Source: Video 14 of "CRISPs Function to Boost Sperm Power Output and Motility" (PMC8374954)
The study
The authors film mouse sperm stuck by the head to a glass slide, with the tail free to beat, and measure tail movement in wild type and in mice lacking the cysteine-rich secretory proteins CRISP1, CRISP2, CRISP4, or both CRISP1 and CRISP4. Some sperm are also exposed to 1 µM recombinant CRISP1 or CRISP4.

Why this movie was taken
The exact sample is unsure. Captions are given only for Videos 1-12, which end with knockout sperm given their own missing protein. By file order this may be from the swap test: Crisp4 knockout sperm given CRISP1, or Crisp1 knockout sperm given CRISP4. Dark-field microscopy, 20x objective, no fluorescent marker; brightness is scattered light. Sperm come from the cauda epididymis, at 25°C. The stated method is 400 frames per second and 0.325 µm per pixel (512 pixels = 166.4 µm); many frames here are duplicates, so real timing is unsure. Sperm are about 110 µm long: mid-piece 24 µm, principal piece 80 µm, end piece about 6 µm. No clock or scale bar.

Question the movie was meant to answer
How does the tail of this tethered sperm beat (shape, amplitude along its length, rhythm) under this condition?

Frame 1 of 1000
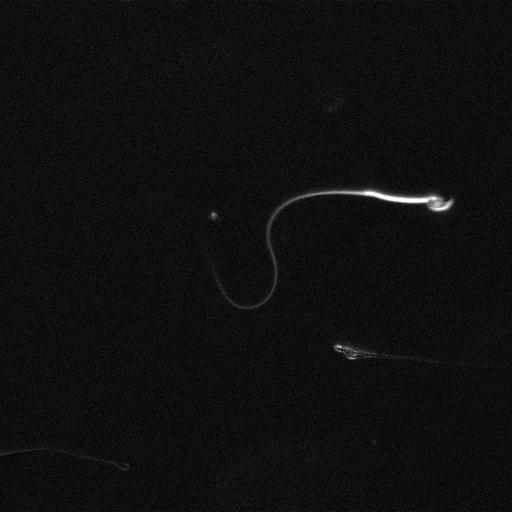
This mouse sperm is held by its hooked head, so its flagellum's work goes into bending rather than swimming away. Behind the head, mitochondria wrap the mid-piece, which scatters light strongly; the thinner principal piece contains the fibrous sheath and tapers to the end piece. From other work, axonemal dyneins slide neighbouring microtubule doublets using ATP, and alternating activity on opposite sides turns sliding into bends that travel toward the tip. Calcium and pH, set partly by the CatSper channel, tune the waveform. CRISPs can regulate ion channels, so the experiment asks whether losing one, or probably here supplying a different family member, changes the beat; this sample's identity is uncertain.

The flagellum is caught carrying bends of alternating direction. The mid-piece curves slightly toward the hook side, the proximal principal piece turns sharply the other way, and a deep reverse bend follows in the distal tail, which fades as it thins or leaves focus. The stiffer, thick-fibred mid-piece stays nearly straight while curvature concentrates distally. This shape suggests active beating, but one frame cannot exclude a static bend or show rhythm. Nearby, a frayed structure is probably a damaged sperm whose tail fibres have splayed.

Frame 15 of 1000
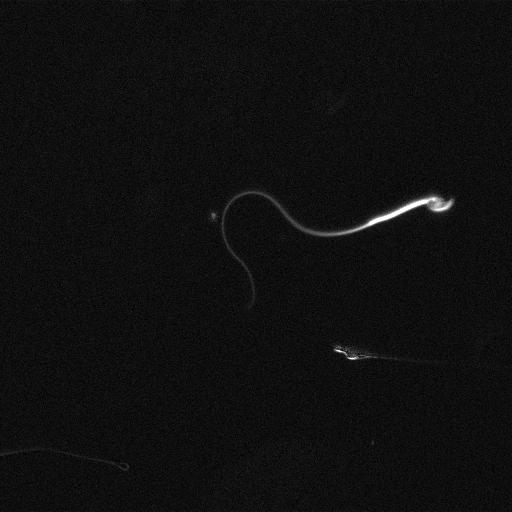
The flagellum is actively beating: bends move along it from head to tip, which rules out the static bend left open earlier. The slight hook-side bend in the mid-piece passes into the proximal principal piece and deepens there, while the opposite bend ahead of it travels roughly 20 µm farther down the tail, if the stated scale holds. The oldest bend runs toward the tip and is largely gone by the end. The mid-piece swings away from the hook side as a fairly stiff lever, and the neck now curves weakly in the reverse direction, probably the start of the next bend.

This handover fits dynein activity switching between opposite sides of the axoneme, with sliding resisted at the base and passed on as curvature. The head stays attached but rocks slightly toward the hook side and back, probably in reaction to the tail. The intact neighbouring sperm does not bend and the frayed one shows no travelling wave, so fluid flow is an unlikely cause. The bends have not yet repeated, so this is too little to judge rhythm or any CRISP effect.

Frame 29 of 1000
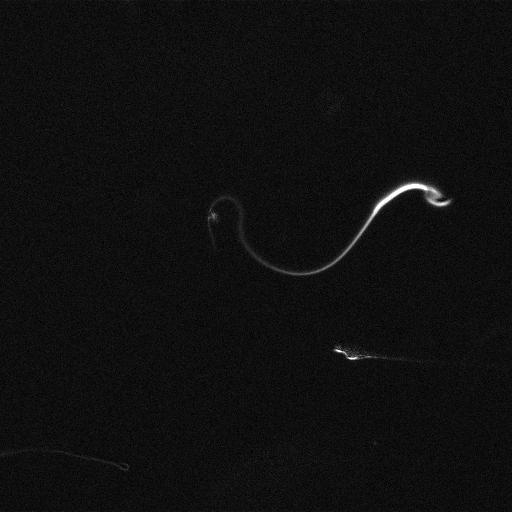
The flagellum is building a strong new bend at its base, where dynein activity has probably switched sides. The weak neck curve deepens through the mid-piece into an arch bending away from the hook, opposite to its curvature at the start. So the mid-piece, which had just swung as a stiff lever, can also bend substantially despite its thick outer dense fibres and mitochondrial sheath. The head tilts with it, farther than before, and probably absorbs some reaction from the tail.

Meanwhile the older hook-side bend moves some 15–20 µm down the principal piece, broadening as it goes, while the bend ahead of it narrows near the tip and roughly doubles its curvature. The distal tail dims, so it may be tilting out of focus, and that tightness may be partly projection. The base changes early and then slows: about two-thirds of the new mid-piece bending comes in the first six frames. Large bends now form in both directions, but no full cycle has closed, so neither rhythm nor a CRISP effect can be judged.

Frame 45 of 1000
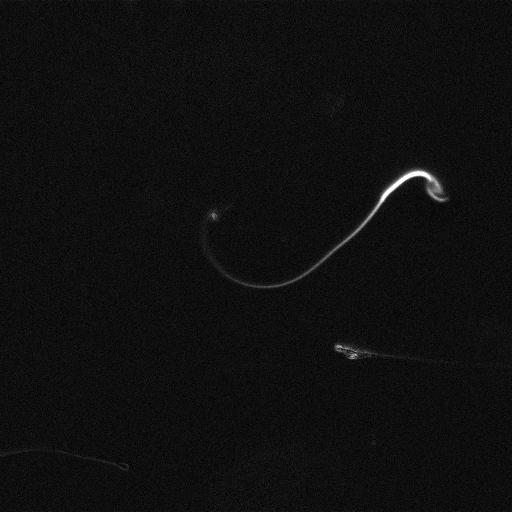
The flagellum finishes sending one bend off its tip while the base still holds the bend away from the hook. The tight reverse curl at the end shrinks and then unwinds, so the tip swings from trailing outward to pointing back along the tail. That leaves the broad hook-side bend, now about 10 µm farther along, to dominate the distal half.

The mid-piece arch, by contrast, tightens near the neck without moving off. The head tilts further on its attachment as the mid-piece lifts, which fits the tail's torque turning a loosely stuck head. Sliding there is probably still toward the same side, with no sign of reversal yet.

Late in the interval the proximal principal piece straightens, leaving a slight inflection between a shallow hook-side curve just behind the mid-piece and the main bend. The basal bend may be starting to spread distally, but passive relaxation behind the departing wave would look similar. The mid-piece has not returned to its starting curvature, so the cycle remains open.

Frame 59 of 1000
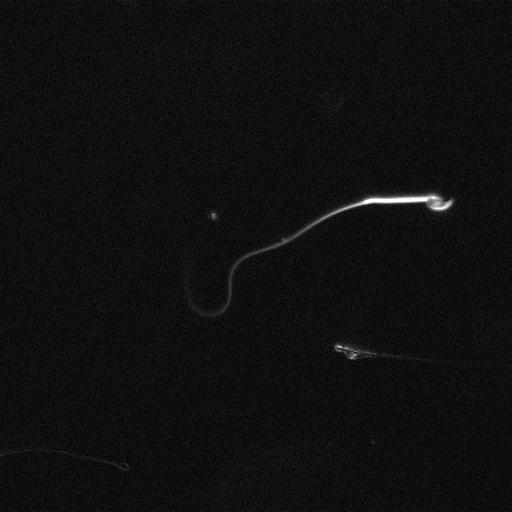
The flagellum now releases the bend held at its base, probably because the dyneins driving that side switch off or the opposing set takes over. The mid-piece arch persists at first, then unbends quickly to almost straight, and the head rotates back with it as the torque relaxes. Part of the away-from-hook curvature passes into the proximal principal piece just beyond the mid-piece.

Before this release, a separate away-from-hook bend grows mid-way along the principal piece, with the shallow hook-side curve between it and the arch. So the earlier suggestion that the basal bend was simply spreading distally looks incomplete: local doublet sliding, or elastic buckling against drag, could have produced this extra bend. It sharpens and travels about 15 µm tipward, while the hook-side bend ahead tightens into a narrow curl. Behind it, the shallow curve flattens.

Small bends thus ride on the main wave, a complex waveform. The mid-piece has not yet bent back hook-side, so the cycle remains open.

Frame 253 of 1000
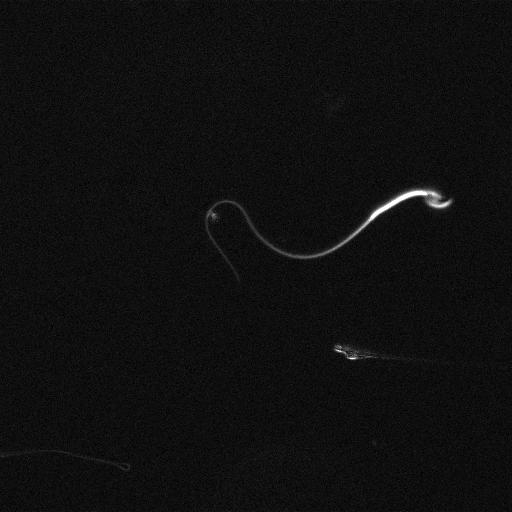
The flagellum is beating rhythmically: full cycles close, with the tail returning almost to the same shape after 52–60 movie frames, 54 in the latest cycle. The mid-piece arches away from the hook while the head tilts, unbends quickly, reverses weakly toward the hook, then begins the next arch. Each bend passes smoothly into the principal piece and runs tipward, with opposite bends coexisting along the tail. Dyneins on opposing sides are thus probably alternating in a sustained cycle, and ATP supply shows no sign of failing.

The base is asymmetric: its away-from-hook arch is much deeper than its hook-side bend. In other mouse-sperm work, release of stored calcium is linked to dominant anti-hook bends and CatSper activation to pro-hook ones [PMC4440731]. A basal bias away from the hook also appears in tethered wild-type mouse sperm [PMC8159377], so it need not signal altered calcium; the tether could add to it.

The extra mid-tail bend ran on to the tip, left it within about 30 frames, and has not formed again, so it was a transient added to the main wave; its cause is unknown. Without a control no CRISP effect can be judged.

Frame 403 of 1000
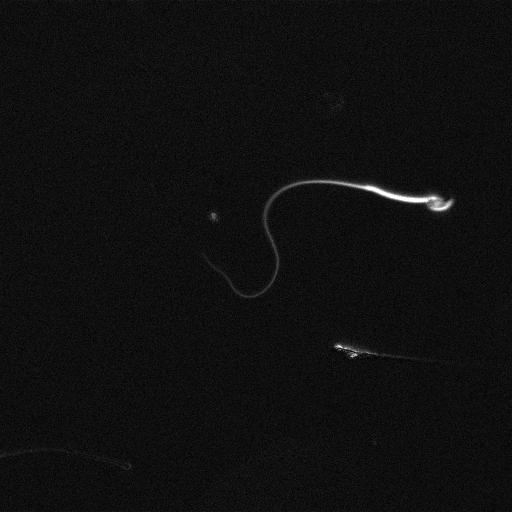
The flagellum keeps up the same travelling-wave beat over many cycles, so its energy supply and dynein switching still look intact. The beat has slowed a little: the latest cycle takes about 62 movie frames, against an average near 56 earlier. The extra mid-tail bend is again absent, supporting the view that it was transient. An apparent pause near frame 295 is a jump and freeze in the recording, not a stall of the beat.

The base works unevenly in time. The mid-piece swings away from the hook and builds its arch over nearly two-thirds of the cycle, then straightens in about 13 frames, most of it within eight, as the head turns back and the curvature passes into the principal piece. Probably the opposing dyneins take over and elastic energy stored in the outer dense fibres is released. The asymmetry is not confined to the base. On average the mid-piece is curved away from the hook and the principal piece toward it, as reported for other tethered mouse sperm [PMC8159377].

The frayed neighbour shifts slightly on its attachment late on, perhaps pushed by flow from the beating tail.

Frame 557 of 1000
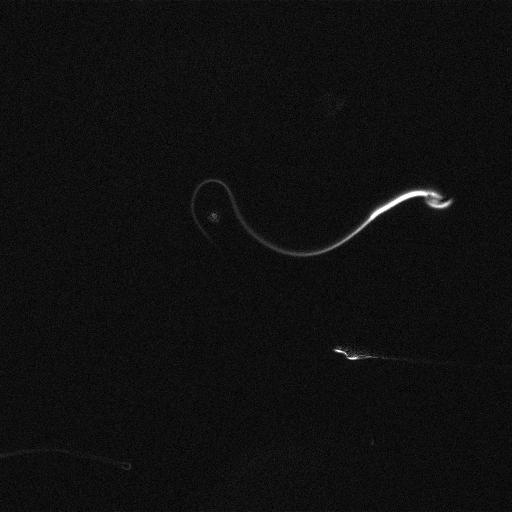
The flagellum sustains its beat with the same sequence at the base: away-from-hook arch, quick release and weak hook-side bend, while the head rocks back and forth. Cycles now take 60–70 movie frames, longer than the roughly 56 of the early beat, so the rhythm has slowed modestly. ATP supply, dynein switching and the attachment nevertheless appear sufficient, as the basal swing has not shrunk. The cause of the slowing cannot be told from one cell.

The released bend tightens as it travels, from a broad curve in the proximal principal piece to a narrow loop near the tip. In rodent sperm the outer dense fibres taper distally, so lower stiffness probably allows tighter bending, although dynein activity and tilt through focus may contribute.

The distal tail repeats less exactly, being flattened and kinked early in the cycle but smoothly looped at its end. A small phase difference explains part of this; contact with a nearby particle could add to it. The frayed neighbour looks more splayed, then narrower, without beating, probably passive movement.

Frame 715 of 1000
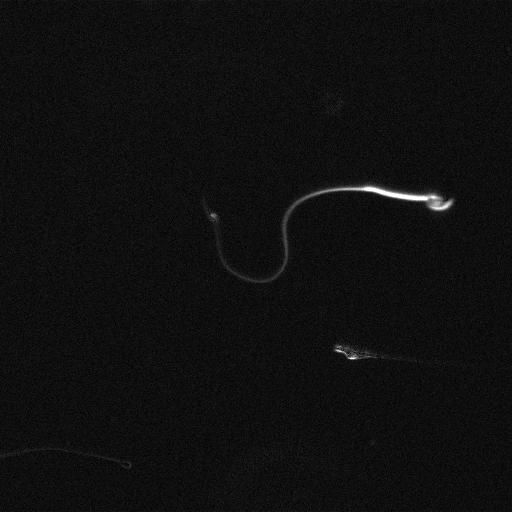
The flagellum keeps the same beat, closing its latest cycles in about 58–62 movie frames, so dynein switching and ATP supply still look sustained, and no CRISP effect can be inferred without a control.

The mid-piece now clearly curves toward the hook before snapping through to an almost straight, opposite tilt within about eight frames. It then arches away from the hook more gradually and unbends quickly again. My earlier emphasis on one abrupt release was therefore incomplete: both reversals can be fast. Threshold-like switching between opposing dynein sets, helped by elastic recoil, could explain this.

The distal tail crosses the nearby particle and moves on without dislodging it, so there is no clear snag; they may lie at different depths. The frayed neighbour narrows and splays roughly in step with this sperm's beat, which fits passive movement by fluid flow.

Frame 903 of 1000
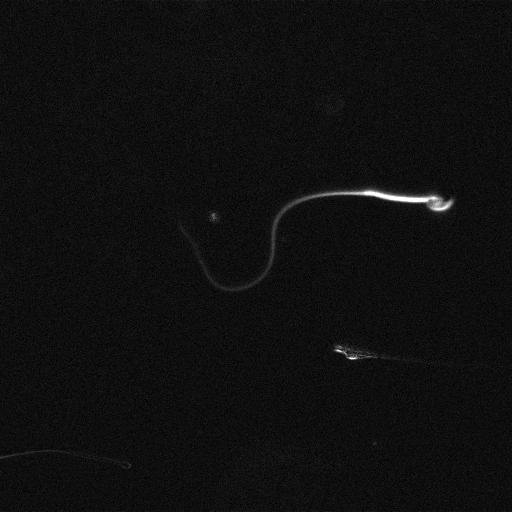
The flagellum is still beating with the same travelling wave near the end of the movie, so ATP supply, dynein switching and the head's attachment show no visible loss. The latest cycle takes about 54–58 movie frames, quicker than the 60–70 of the preceding stretch, so the earlier slowing was not progressive fatigue. The mid-piece bends toward the hook, reverses within about eight frames, and then builds its away-from-hook arch over roughly twenty. It takes about 13 more frames to straighten, and its swing back runs ahead of the unbending.

The distal tail is the variable part. At a similar stage of the beat its bend is now more open, and the tip region reaches about 5–8 µm farther out. Slightly earlier timing explains part of this; low stiffness at the tip could explain more. The distal tail also sharpens and fades within each cycle, so the beat is probably not fully planar. The nearby particle stays put as the tail passes, again arguing against a snag. Any CRISP effect still needs a control.

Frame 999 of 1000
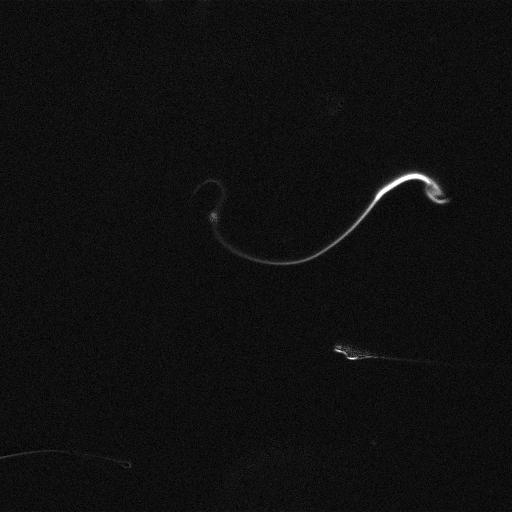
The flagellum is still beating at the end of the movie, closing another cycle in about 58 movie frames, so ATP supply and dynein switching last throughout. A bend outlives the cycle that made it: the hook-side bend starts in the mid-piece and needs slightly more than one cycle to leave the tip, which is why opposite bends always share the tail. Its travel looks slowest while the mid-piece arch reaches its peak and faster as that arch releases, probably because base and tail are mechanically coupled.

The distal tail truly varies between cycles. When the mid-piece next passes through nearly the same release stage as before, the tail is folded more tightly, and about 95 µm along it lies some 6 µm closer in. Timing alone therefore explains less than I suggested.

In summary, this is a sustained, asymmetric travelling wave whose cycle length drifts and whose distal end varies; linking it to any CRISP needs matched controls.

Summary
Axonemal dyneins probably alternate between opposing sides of this tethered flagellum, turning microtubule sliding into bends that travel tipward. Because the head is stuck, some of the reaction rocks it on its attachment. The mid-piece starts weakly curved toward the hook (frame 1), arches strongly away from it by frame 45, releases by frame 59, then repeats. Each bend passes into the principal piece, so opposite bends share the tail.

About 16 cycles are visible, averaging 60 movie frames. The rhythm drifts: cycles range from 52 to 70 frames, averaging about 56 before frame 290, 63 between about 340 and 850, and 58 afterwards. Rocking amplitude also varies, with large tilts near frames 46, 580 and 765. Neither declines steadily, so energy supply and dynein switching appear to last to frame 999. The stall near frame 295 is a jump and freeze in the recording, not a pause of the beat.

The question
The movie answers this partly. The shape is a travelling wave with a deep away-from-hook arch at the base (frames 45, 999) and a weak hook-side phase (frames 1, 715). Averaged over the movie, the mid-piece is curved away from the hook and the principal piece toward it. If the stated scale holds, peak-to-peak sideways movement grows from about 16 µm in the mid-piece to 30 µm in the proximal principal piece and about 40 µm in the distal tail; the fading tip is least certain. The rhythm is sustained but uneven: slow tilting, faster return. Taken at face value, 400 frames per second would give 6–7 Hz. That is unreliable, because companion movies with stated beats of 7.1 and 4.7 Hz would come out near 11 and 10 Hz at that rate. No CRISP effect can be judged without sample identity and controls.

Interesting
First, the beat is biased and sawtooth-like: tilting away from the hook fills about 64% of each cycle. Calcium signalling, passive asymmetry or the tether could cause this. Tethered wild-type mouse sperm and most sperm lacking CRISP2 show a similar mean curvature [PMC8159377], so that bias alone is not a CRISP signature. Calcium imaging, CatSper inhibition and sperm lacking CRISP1 or CRISP4 would help separate causes.

Second, cycle length and head rocking fluctuate, and an extra mid-tail bend appears once, near frames 45–90, and runs off the tip. Switching noise or a loose attachment could explain this. Confidence in the relative timing is good outside the recording break, less in absolute time. Original camera timestamps and many sperm, including firmly held ones, would test it.

Third, similar basal shapes accompany different distal shapes (frames 903 and 959), with fading near the tip. Distal bending may be loosely coupled to the base, or roll out of plane. The variability is clear, its cause uncertain; high-speed three-dimensional tracking would distinguish them.

